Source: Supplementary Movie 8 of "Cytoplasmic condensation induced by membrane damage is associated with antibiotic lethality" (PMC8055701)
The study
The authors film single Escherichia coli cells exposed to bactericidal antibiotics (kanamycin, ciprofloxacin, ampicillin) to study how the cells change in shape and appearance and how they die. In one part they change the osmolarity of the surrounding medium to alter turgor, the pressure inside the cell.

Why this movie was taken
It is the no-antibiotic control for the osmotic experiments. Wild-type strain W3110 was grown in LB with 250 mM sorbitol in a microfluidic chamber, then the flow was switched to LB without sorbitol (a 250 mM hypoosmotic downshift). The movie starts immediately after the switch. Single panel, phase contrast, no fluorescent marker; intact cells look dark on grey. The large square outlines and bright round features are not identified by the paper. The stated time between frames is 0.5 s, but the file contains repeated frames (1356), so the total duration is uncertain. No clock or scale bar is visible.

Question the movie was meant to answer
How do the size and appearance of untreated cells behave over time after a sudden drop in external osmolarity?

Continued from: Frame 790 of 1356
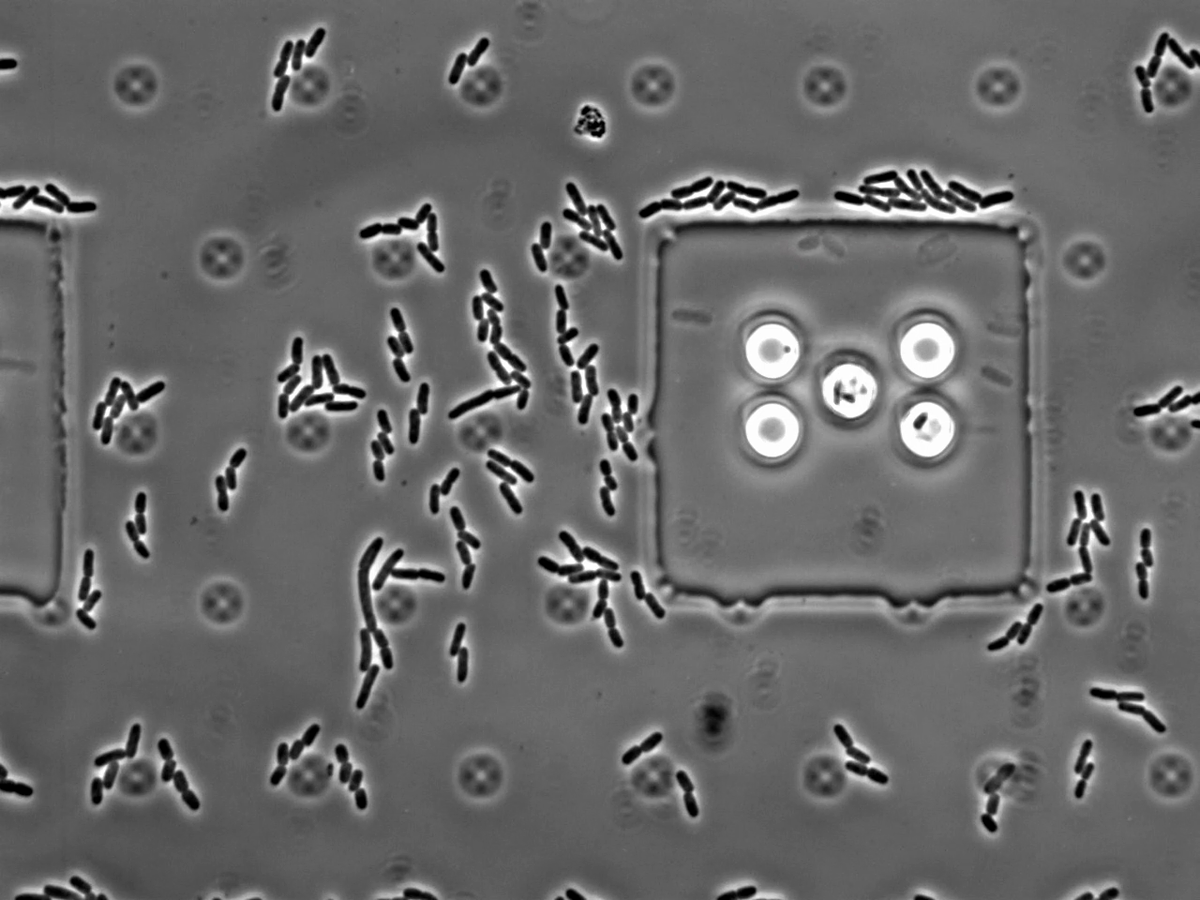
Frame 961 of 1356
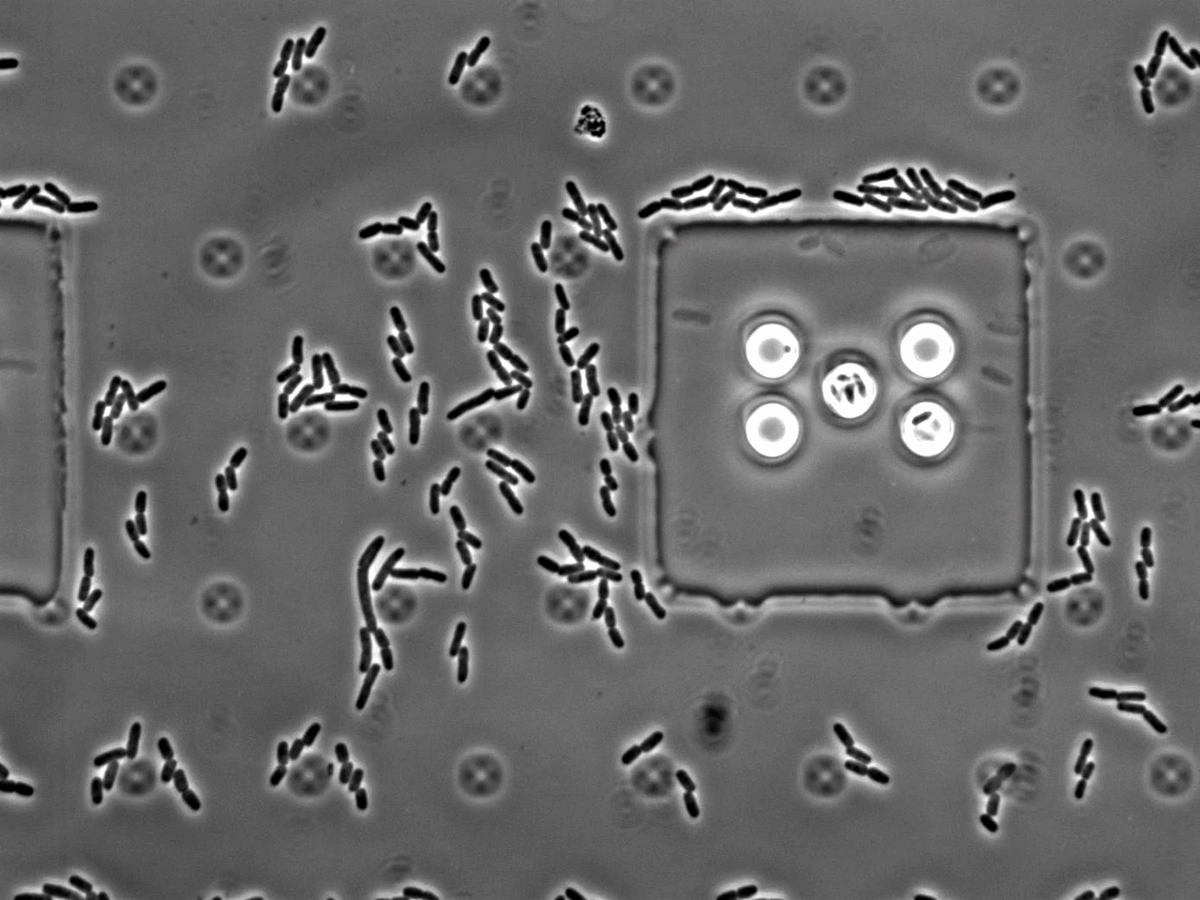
The attached cells keep elongating and dividing at a steady pace with their envelopes intact. The packed rows along the square's upper edge span roughly 1.5 to 2% more, the chain beside the long filament about 1.5%, and the colonies cover about 4 to 5% more area. At 0.5 s per file frame about 85 s passed, and doubling every 20 to 30 minutes would add 3 to 5% of length or biomass, so area matches growth while spans fall short as chains fold. Sustained enlargement without paling or obvious widening fits ongoing wall insertion and biomass synthesis better than swelling, which should have levelled off.

The pair at the lower corner of the square shows division directly: its bent, constricted upper rod becomes two distinct cells. I see no lysis or shrinkage phase.

In the neighbouring well, the short dark body lengthens early into an ordinary slender rod and then stays put. This supports a tipped cell that has lain flat; growth could not do that so fast. Its pale neighbour stays faint, so its state remains unclear. Rods in the central well keep tumbling and end spread out, roughly side by side.

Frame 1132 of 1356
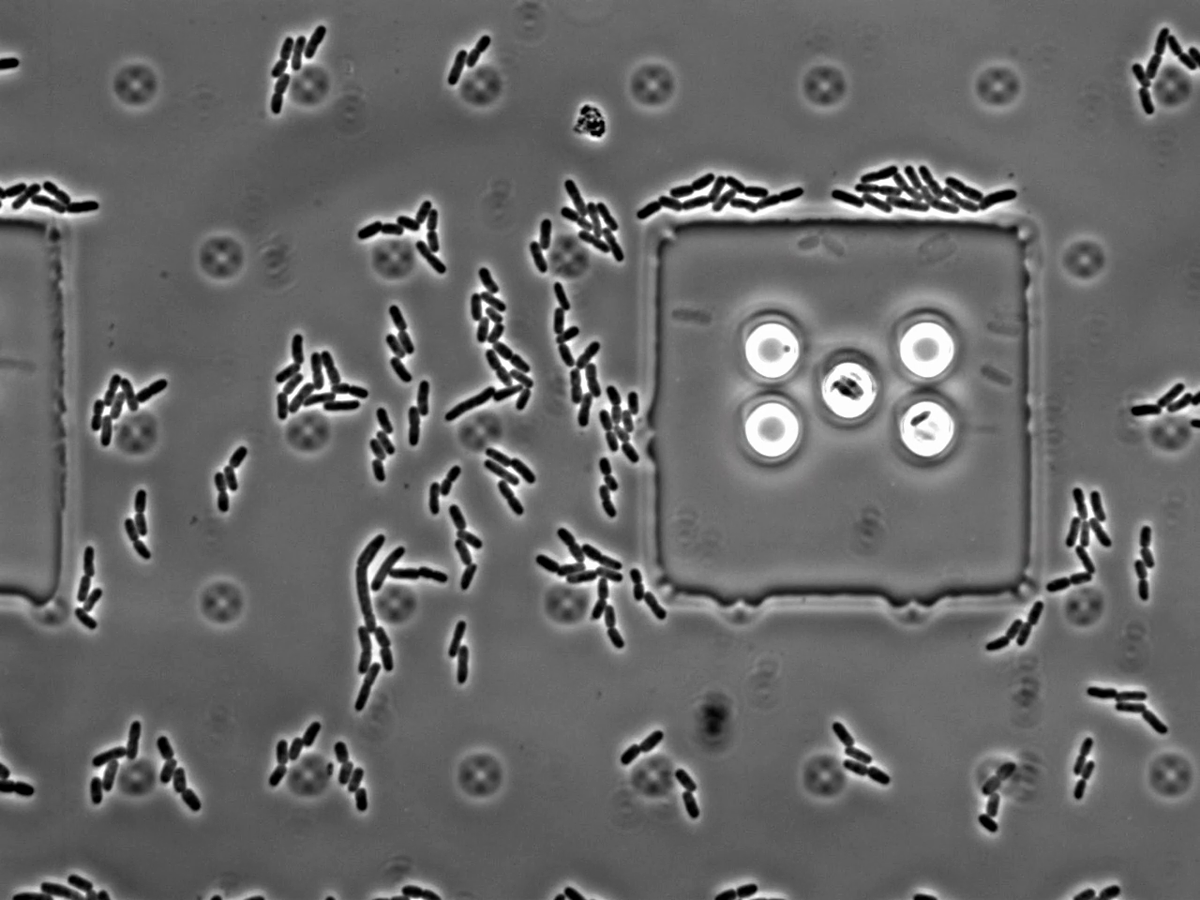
The attached cells go on enlarging and dividing with intact envelopes, and the lengthening shows no sign of levelling off as osmotic swelling should. Both packed rows along the square's upper edge span about 2% more, with their two ends moving apart, and the chain with the long filament gains about 1%. Movement in opposite directions argues against stage drift. The colonies cover about 5% more area, which agrees with doubling every 20 to 25 minutes if file frames are 0.5 s apart and the interval is about 85 s.

The cytoplasm stays dark and the rods do not visibly widen, so biomass synthesis is probably keeping pace with wall insertion. Constrictions deepen in several rods, including one in the column of cells above the long, dark rod, and that long rod's end segment now lies offset from the rest, as a separated daughter would. The longest filament begins to narrow near one end. I see no lysis or shrinkage.

The loose rods in the central well pass through parallel and crossed arrangements and end overlapping in a dark cluster. In the neighbouring well, the slender rod stays put beside its faint neighbour, probably held against a surface.

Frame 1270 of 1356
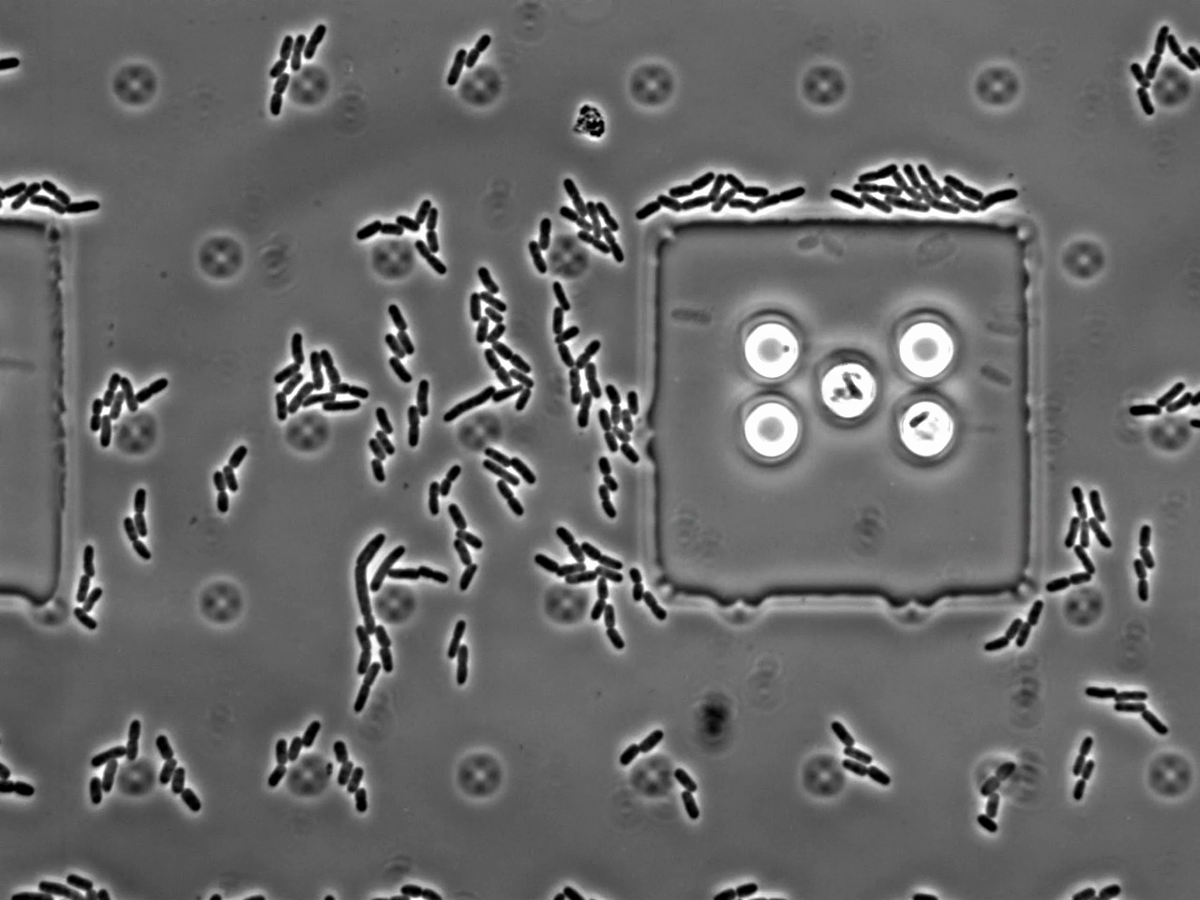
The untreated cells are still elongating at a growth-like pace and dividing, and their envelopes remain sound. The two packed rows along the square's upper edge span about 1 to 1.5% more, with their ends again moving apart, the chain with the long filament changes by about 1%, and the colonies cover about 4% more area. At 0.5 s per file frame about 70 s passed, in which doubling every 20 to 30 minutes would add 3 to 4%.

Since the start the rows have lengthened by about 10 to 16%, but the area of the growing colonies has risen by about a third, because daughters fold alongside one another. That is what roughly 10 minutes of growth predicts once the early osmotic changes are over. An isolated pair left of the square shows the division cycle plainly: its lower rod, only slightly pinched before, now looks like two cells. The cytoplasm stays dark, and I see no lysis or shrinkage.

In the central well, at least three loose rods pass from parallel into a triangle, back to parallel, then overlap, so the group is still freely mobile. The slender rod and its faint neighbour in the next well stay put.

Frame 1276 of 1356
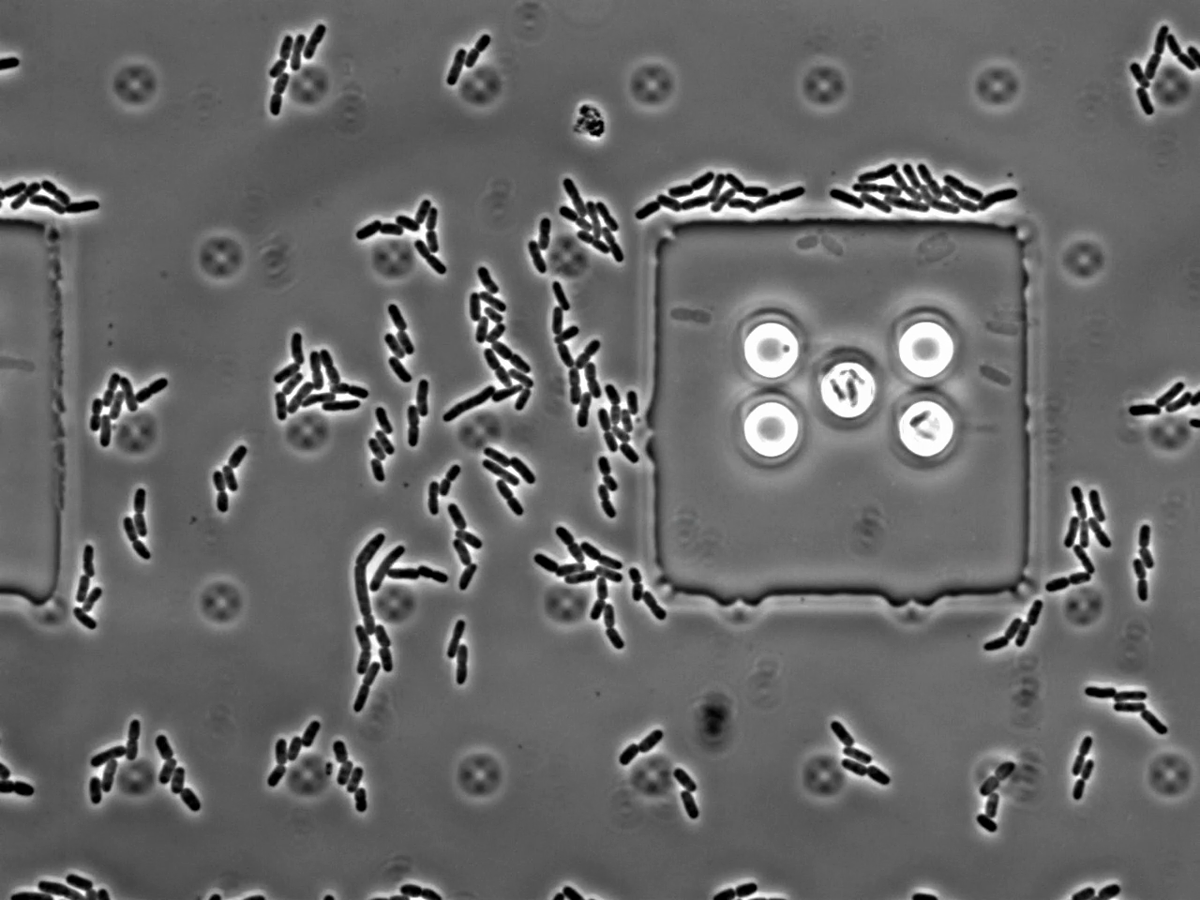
The attached untreated cells remain intact, and nothing in this interval points to a delayed osmotic failure. The rods do turn paler for a moment and then regain their dark, dense look, but the debris clump and the chamber edges fade and recover with them, so this is a focus shift rather than cytoplasm leaking out and returning. Only about 3 s should pass, when growth would add at most about 0.2% to cell length, so the unchanged outlines say nothing new about elongation.

The pale rods inside the square become crisper after refocusing but stay just as faint. Poor focus therefore does not explain their low contrast; they may be ghosts that have lost much of their cytoplasm, or intact cells in a region with different optics. In the neighbouring well the slender rod softens while staying roughly in place, again probably focus, and the state of its faint neighbour remains uncertain.

The loose cells in the central well do move: their overlapping cluster opens into roughly parallel rods, a turn that Brownian motion or swimming could produce.

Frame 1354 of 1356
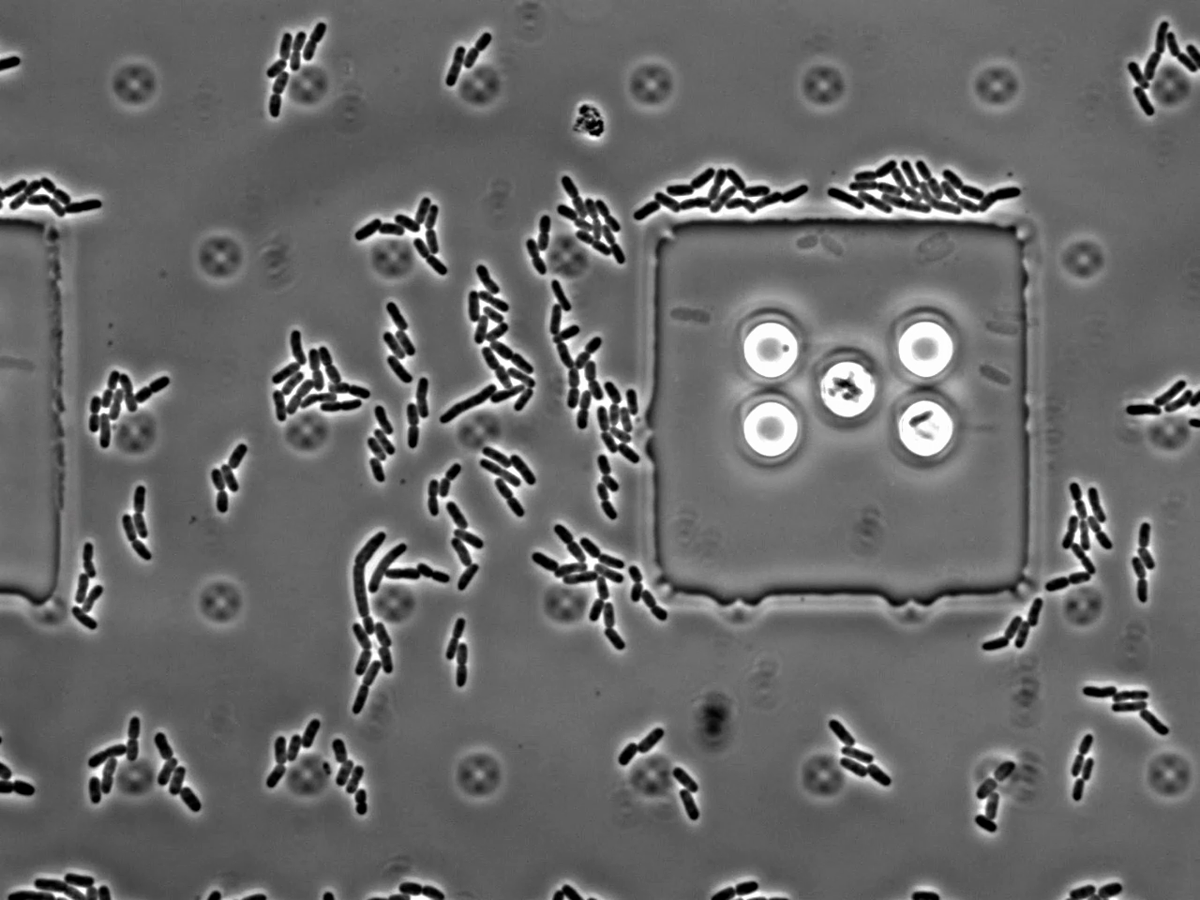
The untreated cells end the movie enlarging faster per frame, with their envelopes sound. The two packed rows along the square's upper edge again spread at both ends and span nearly 3% more, the chain with the long filament about 1%, and single chains about 4 to 5%. That is about three times the earlier pace and more than the 2% expected from growth in 39 s at 0.5 s per frame. The change follows the refocusing, so frames may simply be spaced further apart after an interruption. A real growth-rate overshoot, as reported after hypoosmotic shock in other work (PMC12266720), is possible, but the movie has no clock to separate them. Renewed swelling is less likely, because the rods do not visibly widen or pale.

Several divisions become obvious: a short cell is pinched off the end of the longest filament, and rods beside and below it each look like two cells.

For this control, then, wild-type cells absorb a 250 mM downshift with a volume change of a few percent, no visible lysis or bulging, and continued growth and division.

In the neighbouring well the slender rod darkens again in place, supporting a focus change rather than leakage; its faint neighbour stays ambiguous. The central rods gather into a cluster that keeps rearranging, so they remain loose.

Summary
Untreated *E. coli* survive the downshift with a small, multi-step volume response and keep growing and dividing. Sorbitol removal draws water in. From other work, the stretched wall and outer membrane bear that load, and mechanosensitive channels vent solutes if membrane tension rises too far.

In frames 1 to about 33 every measured chain lengthens, by about 2%. By about frame 49 all have shortened by about 0.6%, while the cytoplasm looks slightly darker. Elongation is then slow until about frame 260. Between about frames 260 and 310 the chains gain another 2%, roughly twice the growth pace, and pale slightly. From about frame 310 they elongate steadily, constrict and divide, and daughters slide alongside one another.

The pace fixes the clock. Growing colonies gain about 45% in area. At 0.5 s per file frame the movie lasts about 11 min and the steady phase doubles in about 23 min, as expected in LB. The shorter reading, 3.8 min in total, would need doubling in under 8 min. The packed rows span only 13 to 20% more because siblings fold together.

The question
The movie answers the question for shape, survival and the direction of the length changes. It clearly shows that untreated attached cells do not lyse, bulge or lastingly pale after losing 250 mM sorbitol. They swell a little over about 16 s, partly shrink over about 8 s, and recover at about 130 to 155 s, which agrees with the movie caption's statement that volume recovers around frame 300. Steady growth follows.

It does not give the full swelling amplitude. There is no pre-shift frame, water entry may precede filming, and width changes of a few percent cannot be separated from focus and contrast. Solute release, channel opening and turgor restoration explain the sequence but are not seen. The brief paling at frame 1273 was defocus.

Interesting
First, all measured chains reverse together at about frame 34 and speed up together near frame 280. Synchrony across the field points to the shared medium change and a common osmotic programme rather than individual cell cycles. The darkening near frames 34 to 60 may also mark sorbitol-poor, less refractive medium arriving. A dye in the new medium and a channel-deletion strain would separate these.

Second, the longest filament parts from a normal-length cell at one end by about frame 60, and a short cell is pinched off the same end between about frames 1130 and 1354, while the rest stays long. It may divide near its poles, as recovering filaments do in other work. FtsZ and membrane labels would test it.

Third, straight chains become staggered or side by side by frame 1354, as in the four-rod group beyond the square. Daughters may be buckling because surface adhesion resists their elongation. The rearrangement is clear, the cause a guess; varying adhesion would test it.

Fourth, the pale rods inside the square neither lengthen nor divide measurably, and stay faint even when their outlines are crisp. They may be dead ghosts, or cells confined or starved there. Propidium iodide and a DNA stain could separate these.

Fifth, lengthening per frame triples after about frame 1285. Wider frame spacing after refocusing or a real growth-rate overshoot could cause it; a time stamp would decide.

